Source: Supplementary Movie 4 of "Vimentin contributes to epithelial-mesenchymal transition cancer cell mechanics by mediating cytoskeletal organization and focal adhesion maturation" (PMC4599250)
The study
The authors lower the intermediate filament protein vimentin in MDA-MB 231 cells, or add it to MCF7 cells, which have little of their own, and examine migration, cytoskeleton, adhesions and cell mechanics.

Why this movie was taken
It is the control recording for the vimentin-expression experiment. MCF7 human breast cancer cells carry the PSmOrange vector without vimentin (PSmVec). They were seeded at low density for 18 hours, changed to 1% serum medium and imaged with a 20X objective every 15 minutes for 9 hours. The view is a single greyscale transmitted-light panel; no fluorescence is shown. Coloured dots and lines are tracking marks added by software, one colour per followed cell, though colours may repeat; they do not report any protein. No clock or scale bar is visible.

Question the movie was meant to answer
How do individual control cells move and change shape over the recording, how far do they go, and in what directions?

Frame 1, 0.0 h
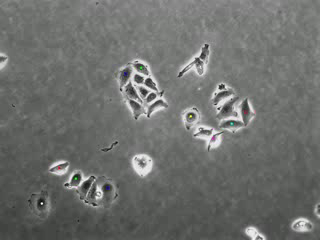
These are probably MCF7 cells, a luminal breast cancer line that keeps much of its epithelial character. In other work, MCF7 cells hold to one another through E-cadherin junctions tied to actin and depend on keratin for tight cell-cell adhesion (PMC7801129), with little vimentin. To move, such a cell must push out an actin-driven lamellipodium, grip the substrate through integrin adhesions, and contract to release its rear, while any neighbour it adheres to restrains it. These controls carry the vector without vimentin, so their wandering sets the baseline for judging what added vimentin does. Reduced serum supplies no directional cue and should limit growth-factor stimulation.

After 18 hours on the dish, most cells have attached and many have joined small islands. About nine cells form the most compact one, meeting along close borders, with pointed or concave free edges that suggest tension between anchored corners. Other groups are looser, and one isolated cell near the lower group is spread flat with a thin, ragged margin, probably lamellipodial. Several cells are narrow and spindle-like, and a few are thick and phase-bright; a bright, rounded body below the compact island could be one poorly spread, dividing or dying cell, or a tight clump of several. The followed cells are either alone or at group edges, where free margin is available. One frame cannot yet show who is moving.

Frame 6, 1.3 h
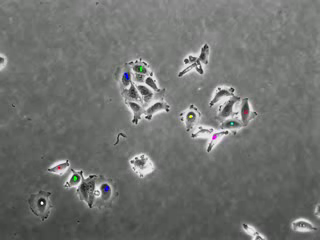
The cells spend this first stretch working their edges far more than travelling. Dark knobs and folds come and go along free margins from one frame to the next, while the tracked cell bodies shift only slightly; the tracked cell on the compact island's side moves most, by about a quarter of a cell length, and stays in the island. The knobs are probably ruffles: actin pushes the membrane out, but where it fails to form lasting integrin adhesions it lifts and folds back. The isolated flat cell shows this well, remodelling its outline around a nearly stationary centre, as if no single front dominates.

Within the compact island, cells change shape without leaving. Two interior cells lose the border between them by 0.8 h, perhaps because one spreads over the other, and a thin lamella extends from the side facing the looser group. In the spindle-like trio, the short middle cell pushes a knobbed protrusion across to the opposite side by 1.0 h.

The bright body below the island grows knobs around its rim, so it is more likely alive and poorly spread than entering division, though blebbing remains possible.

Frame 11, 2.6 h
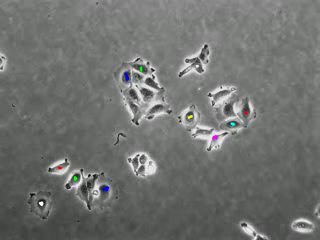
The bright body below the compact island now looks like a tight clump of about four cells. Its side toward the island thins first, by 1.8 h, and by 2.6 h separate dark bodies with bright borders are visible, while one part stays rounded and bright. Probably the cells are spreading as integrin adhesions form and actin pushes their edges out; large vacuoles are a less likely explanation, and I see no clear division.

Elsewhere, some ruffling gives way to modest spreading. The narrow cell at the lower edge of the looser group broadens from about 2.1 h as a thin lamella fills in along its free side, yet its body hardly advances. A neighbour inside that group also flattens into the gap beside it.

Tracks remain shorter than a cell length, and the islands keep their members. Protrusion alone is not producing travel; cell–cell adhesion may hold grouped cells, but the isolated flat cell also stays put, so weak polarity probably contributes.

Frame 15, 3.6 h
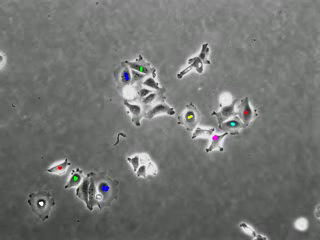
At least three untracked cells have probably entered mitosis, giving up their spread shape within a frame or two. The upper cell of the looser group retracts by 2.8 h and is a smooth, bright sphere by 3.1 h, as is the oval cell at the lower right. A cell on the compact island's outer side draws in at 3.3 h and is round by 3.6 h. In other dividing cells, Cdk1 with cyclin B dismantles integrin adhesions (PMC9106588) while Ect2 activates RhoA to stiffen the actomyosin cortex (PMC3763371). Smooth outlines without blebs favour this over death, but only daughter cells would prove it.

Inside the island, one dark interior body now appears as two. They lie where two cells lost their border in the first hour, so these are probably the same overlapped cells, drawn apart as their neighbour withdrew, and not a division. In the clump below, one cell turns bright and thick again, so the spreading I described is reversible.

Tracked cells still hardly travel. The spindle cell at the loose group's lower edge sets down a second foot by 3.1 h, yet its body stays put, perhaps because its anchors pull against each other.

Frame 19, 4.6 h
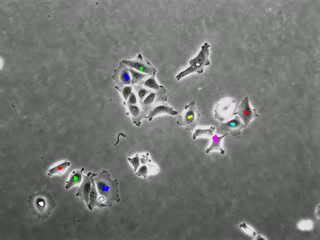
The compact island gains a cell: the rounded cell on its outer side has divided, which confirms mitosis there. It lengthens by 4.1 h, as in anaphase, two bodies lie in its place at 4.4 h, and by 4.6 h both are flat and dark, in line above an older neighbour that was there throughout. Such quick respreading probably reflects integrin adhesions re-forming as Cdk1 activity falls, and the daughters remain in the island. The lower-right sphere elongates at 4.6 h, perhaps entering anaphase or cytokinesis, about 1.5 h after rounding.

The loose group's upper sphere is less clear. From 3.9 h it shifts over its flat neighbour and becomes a broader, thick mass with a ragged rim, perhaps daughters lying on that neighbour, or the neighbour rounding too. No separate daughters are visible, and the neighbour's own dark body can no longer be made out.

The spindle trio's separate outlines become one elongated body within a single interval, at 4.4 h, as the short middle cell flattens into line with the others; close apposition, overlap or fusion could all look like this. The isolated flat cell's margin becomes thinner and more even, consistent with weak polarity. Tracked cells still hardly travel.

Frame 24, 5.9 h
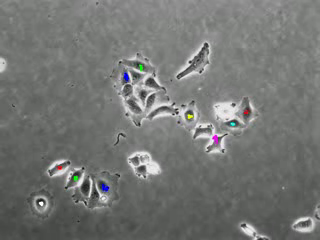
The compact island keeps both daughters of its division. The upper one stays a distinct round body beneath the tracked side cell, while the lower one settles against an older neighbour from 4.9 h until the two look like one long oval by 5.4 h. The older cell's small bright spot persists at the far end of the oval, so this is probably a daughter overlapping a resident cell, as the pair compete for the same strip of substrate.

The cell at the lower right leaves its rounded state and re-attaches, but it doesn't prove a division. Its rim turns ragged at 4.9 h, a dark body shows by 5.1 h, and by 5.9 h it is a flatter, pointed oval. Two daughters pressed together could look like this, but so could one cell that rounded and respread. The loose group's upper mass contracts and becomes angular from 5.7 h, with dark knobs at its corners that are probably new footholds. It is still thick almost three hours after rounding, and no daughters are visible.

The island's corner cell stretches until its tip meets or nearly meets the thin margin of the tracked flat cell between it and the loose group. In the lower-left group, a narrow cell spreads a lamella outward, most clearly by 5.4 h. The small clump thickens again. Tracked cells still rework their edges nearly in place.

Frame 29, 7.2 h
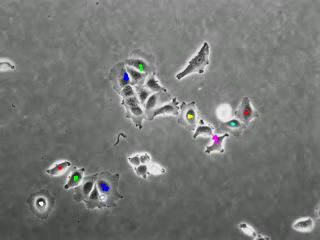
The loose group's thick upper cell gives up its corner footholds and, by 6.2 h, is a smooth, bright sphere that stays so through 7.2 h. No flat neighbour is visible beneath or beside it, only the two tracked cells, so the group shows one body fewer than before the first rounding. The sphere is also slightly wider than the first one, by about a fifth at 7.2 h, although brightness and focus affect this. In other work MCF7 cells can enter an adherent neighbour around division (PMC5505699), so one cell inside another is possible; stacking, or loss of one cell, is too. The absence of blebs gives no sign of apoptosis.

On the compact island's outer side, the long oval resolves into two bodies from about 6.4 h, separated by a thin border by 7.2 h: the lower daughter and its older neighbour regain separate outlines.

At the island's top, the tracked cell spreads a broad, thin lamella, clear from 6.7 h, yet its nucleus hardly follows, perhaps because neighbours anchor its rear. In the lower-left group, the wedge-shaped cell shortens as neighbouring lamellae fill in around it. The clump's bright cell extends a pointed foot, and a round cell at the field's left edge elongates. Spreading still isn't becoming travel.

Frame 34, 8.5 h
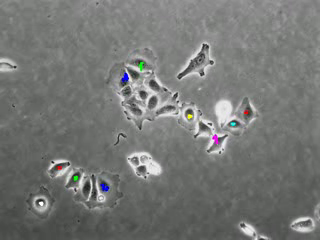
The loose group's upper cell ends its second rounding by reaching back toward the substrate. The sphere becomes two-lobed by 7.5 h, with a smaller lobe against the tracked cell below it, and by 8.2 h that side is a tapered foot with dark knobs, while the main body stays thick. The neck between the lobes could be cytokinesis, but no separate daughters follow, so one body regaining an integrin-based foothold fits as well. The clump's bright cell does the reverse, withdrawing its pointed foot by 8.0 h and rounding.

In the lower-left group, the wedge-shaped cell lengthens from about 7.7 h into a narrow strip between its neighbours, undoing its earlier shortening; shared borders probably confine it. The spindle body made from the former trio pushes out short side feet and, by 8.5 h, shows a second, smaller nucleus-like oval beside the first. Between the tracked flat cell and the tracked spindle cell, an untracked cell turns from a bar into a wedge from about 7.7 h, its new point reaching toward the flat cell.

The island's top lamella persists, and its nucleus has followed only slightly. Tracks barely lengthen, so these control cells remain active at their edges and weakly migratory.

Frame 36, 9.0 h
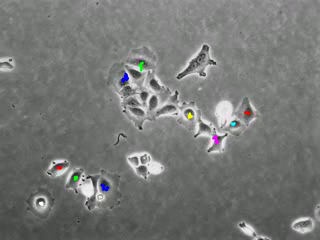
An untracked cell in the lower-left group gives up its spread shape, probably on entering mitosis. It is still a flat, dark oval at 8.7 h but thick and bright by 9.0 h, and its outer lamella is gone. Small dark knobs remain between it and the tracked neighbour, perhaps retracting attachments. The speed fits mitotic rounding, but the recording ends before any division, so simple detachment remains possible. The wedge-shaped cell beside it, until now a narrow strip, broadens at its upper end by 9.0 h, which supports the idea that neighbours had been confining it.

The spindle body beside the island still shows two nucleus-like ovals. Since it formed when separate outlines joined at 4.4 h, it may hold two closely apposed cells, though fusion or a cell that was binucleate all along is not excluded. The loose group's upper cell stays thick, its fate unresolved.

Over nine hours, the tracked cells' paths span less than about half a cell length, with no shared direction. Frequent protrusion without lasting polarity or rear release probably explains this weak baseline migration.

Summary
These probable MCF7 control cells kept pushing at their edges but seldom moved their bodies. Migration needs actin-driven protrusion, integrin grip, and contraction that releases the rear. Here protrusion was frequent. Ruffle-like folds came and went from the start, narrow cells flattened by 2.6 h, and the cell at the compact island's top spread a broad lamella, clear from 6.7 h. Its nucleus followed only slightly by 9.0 h. Cell–cell adhesion probably restrained grouped cells, while the isolated flat cell, ragged on all sides, probably lacked a stable front.

Several untracked cells rounded. One on the island's outer side rounded by 3.6 h, lengthened by 4.1 h and divided by 4.4 h. Both daughters stayed in the island; the lower one overlapped an older neighbour for about an hour before their outlines separated again. The lower-right cell rounded by 3.1 h but by 9.0 h was a flattened oval much as before, with no clear daughters. The loose group's upper cell rounded twice and stayed unresolved. A lower-left cell rounded at 9.0 h, too late to see its fate.

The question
Over nine hours, followed cells changed outline repeatedly, but their marked paths span less than about half a cell length. The tracks are short and often doubled back: the island's side cell made most of its small move in the first 1.3 h, the island's top cell ended slightly outward of its start, and others mostly jittered in place, with no shared direction. The 0.0, 4.6 and 9.0 h frames show this best, since each marked nucleus stays close to its starting place. The movie answers the question clearly for weak displacement, but only partly for distance and direction: there is no scale bar, few cells were followed, and short, crowded tracks hide step order. It cannot alone show what vimentin changes. In the neighbouring recording, presumed to be the vimentin-expressing cells, several tracks run two to five times the longest here, in line with other work in which added vimentin increased MCF7 migration (PMC9776984), but that compares one field with one field.

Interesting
1. In the loose group, an upper cell and its flat neighbour are distinct until 3.6 h, but one thick mass remains at 4.6 h and one sphere at 7.2 h, about a fifth wider than the first sphere. MCF7 cells are known for entosis, in which one cell enters another, and it can coincide with division (PMC5505699). Stacking, or loss of one cell, could look the same. Low confidence; membrane labels in two colours with confocal imaging, or ROCK inhibition, would test it.

2. The spindle trio becomes one outline at 4.4 h, with two nucleus-like ovals by 8.5 h. This could be fusion, a cell binucleate from the start, or close apposition; the rod-like member may never have been a separate cell. Low confidence; E-cadherin and nuclear staining, or mixed-colour cells, would distinguish them.

3. The compact island's corner cell reaches the tracked flat cell that lies between the island and the loose group, nearly touching from about 4.9 h and meeting it by 7.2 h; by 9.0 h a chain appears to run on to the loose group, though bodies barely moved. Spreading may build contacts without migration. Moderate confidence for the approach, low for true junctions; live E-cadherin imaging and blocking antibody would test it.

